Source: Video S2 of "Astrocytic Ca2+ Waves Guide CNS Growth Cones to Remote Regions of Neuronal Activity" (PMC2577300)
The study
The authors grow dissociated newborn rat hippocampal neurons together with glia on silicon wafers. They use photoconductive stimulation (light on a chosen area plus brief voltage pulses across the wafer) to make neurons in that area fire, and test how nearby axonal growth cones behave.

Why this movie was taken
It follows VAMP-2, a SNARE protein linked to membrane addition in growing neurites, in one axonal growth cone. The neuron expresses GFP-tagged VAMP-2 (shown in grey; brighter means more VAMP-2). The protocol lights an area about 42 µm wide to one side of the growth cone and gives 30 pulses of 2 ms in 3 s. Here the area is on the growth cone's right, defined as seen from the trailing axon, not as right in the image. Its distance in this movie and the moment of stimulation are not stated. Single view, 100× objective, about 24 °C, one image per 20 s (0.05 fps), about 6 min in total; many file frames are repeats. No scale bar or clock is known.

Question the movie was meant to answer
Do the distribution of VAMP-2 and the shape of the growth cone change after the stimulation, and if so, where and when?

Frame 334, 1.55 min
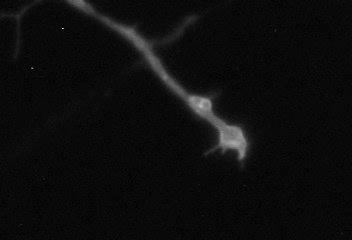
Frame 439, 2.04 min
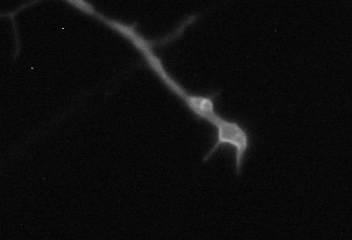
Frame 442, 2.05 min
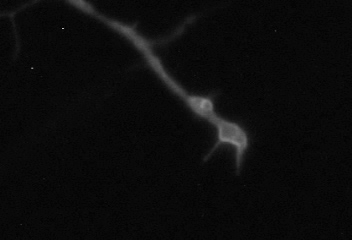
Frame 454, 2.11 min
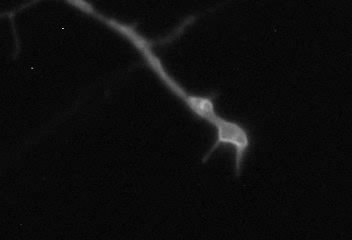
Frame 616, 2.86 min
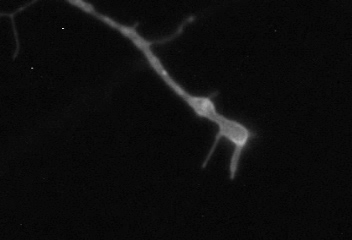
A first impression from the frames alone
Protrusions swing clockwise again and again, so the right turn could include an intrinsic handedness. Seen: viewed from the axon, the leading strand hooks right (about 1.4-2.0 min). A spike pointing left at 2.57-2.91 min is followed by a filopodium pointing forward along the process at 3.4-3.9 min, which folds against it. A second outer-corner spike at 5.19-5.48 min then disappears beside the process by 5.66 min. An earlier rightward strand swing (0.68-0.75 min) was partly reversed, so the bias is not absolute. Established, recalled and to be verified: hippocampal growth-cone filopodia have been reported to rotate with a fixed handedness driven by class V myosin, biasing neurites rightward on flat substrates without any cue. Inference: because stimulation was also on the right, this single movie cannot separate attraction from built-in chirality.

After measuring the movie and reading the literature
Nerve-tip spikes swing both ways, not just clockwise
In one stimulated nerve tip, three of the five protrusions that could be followed swung clockwise and two swung the other way, including the longest-lived spike (about 35 degrees), so this movie gives no good evidence of a built-in handedness.

The tests that would decide this are missing: left-stimulated cones, unstimulated cones tracked for sweep direction, height, and myosin V block. The one test available here, counting every protrusion that can be followed, came out against a uniform sense: three of five turned clockwise and two counterclockwise, in one cell.

Part of the observation holds. The leading strand turned clockwise from about 57 to 95 degrees between frames 316 and 376, then to about 111 by 733, while the axon heading stayed at 43-45 and drift stayed under a pixel. A left-side filopodium swept about 15 degrees clockwise from frame 733 until it merged with the strand; a second swept about 37 degrees between 1117 and 1207.

The first reader's list was selective. The longest-lived filopodium, on the right flank, turned counterclockwise from 146 degrees at frame 334 to 110 at 823, mostly by movement of its tip, with some shift of its base. A left spike moved counterclockwise at 523-616 before blurring, and is not demonstrably the filopodium that appears at 733. The strand's early clockwise swing reversed completely.

Three of four flank protrusions closed on the strand; one moved away, and the right-hand gap reopened to about 20 degrees at 1033 before closing again. I infer that one strand is consolidated while its neighbours fold toward it, but four events cannot exclude independent sweeps. Cause and mechanism are untested. Handed rotation is not strictly excluded either, since a screw motion in depth can look counterclockwise beneath the cone.

The recalled literature is real. Right-screw rotation of hippocampal filopodia and clockwise neurite growth are described in PMC5736583, crediting a 2010 paper that I could not open. Quoted speeds for free filopodia are about ten times or more those here, on a clock uncertain by about twofold against Figure 3A.

The design point is fair: the source paper stimulated only on the right and shows no left-stimulated or unstimulated trajectories. But its no-pulse cones had a larger right side in 47% of 25, against 95% of 20 stimulated, so a right bias does not explain the short-term effect, although Figure 2E's unstimulated ratio of about 1.10 may hint at a weak one. Figure 3A and the movie agree in handedness. The other movies opened cannot test this, and Figure S1 is electrophysiology. As evidence for chirality, this movie is weak.

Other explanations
1. Intrinsic right-screw rotation. For: verified in print for hippocampal cones; 3 of 5 protrusions go clockwise; both late left sweeps follow a defocused outer lobe, as a filopodium coming down from above could look; a 3D screw could make a filopodium under the cone look counterclockwise, so the inner filopodium does not strictly exclude it. Against: 2 of 5 counterclockwise, one on the left side where the model predicts clockwise; the reversed strand swing; speeds of about 5-6 deg per 100 frames (roughly 0.2 deg/s, uncertain about twofold), about ten times or more below the few deg/s or ~0.016 Hz quoted for free filopodia, though 24 C and adhesion could slow them; no right bias in the paper's unstimulated or blocked cones. Probability of a material contribution: about 0.1.
2. Attraction alone, protrusions reorienting toward a stimulus near 134 deg (axon heading + 90, inferred). For: the strand turns 57 to 110. Against: the inner filopodium passes 134 near frame 400 and keeps turning away to 110. About 0.1 as sole account of the sweeps; open as cause of the strand turn.
3. Independent random sweeps with no common cause. 3 of 5 and 3 of 4 cannot exclude this. About 0.17.
4. Artefact (drift, mirror, focus). Drift excluded. Movie and Fig 3A agree in handedness and the microscope is upright, but a mirrored camera chain behind both cannot be excluded. About 0.03.

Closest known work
Nearest opened: PMC5736583 (Tamada and Igarashi 2017). Same: hippocampal growth cones, clockwise neurite growth on flat substrate, right-screw filopodial rotation. Differs: mouse, unstimulated, 3D imaging in gel for the filopodia, 8 growth cones with statistics, 37 C culture. It credits the finding to Tamada et al. 2010 J Cell Biol ('Autonomous right-screw rotation of growth cone filopodia drives neurite turning'), which I could not open.
PMC8960877 (opened): of 68 filopodial tips of other cells, 51% counterclockwise seen from the tip, 9% clockwise, 40% undetermined. Differs: not guidance, 3D tracked.
PMC2577300 (source, opened): right-only stimulation with the controls above.
Left as new: only the remark that right-only stimulation in this assay coincides with the known bias; I found no paper making it (searches 7, 8, 13, 22, 23, 26, 27). It is a design point, not a result of this movie.

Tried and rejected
Whole-component PCA failed while strand and inner filopodium were joined (frames 334-454); replaced by boxed ridge fits at six settings and polar kymographs. Automatic ridge fits of the outer spikes were unreliable, so polar peaks and images were used. The curvature slope for the 1024-1112 lobe is noise and unused. The fixed-radius ring for the inner filopodium stayed at 150-155 deg, which seemed to say that it did not swing; the tip/base split shows that tip and base both move, the tip more. My earlier figure of 45-50 deg relied on the hazy frame 292 and is narrowed to about 35 deg. Treating the 541-637 spike as the 733 filopodium was rejected. Drift was rejected. Height could not be measured.

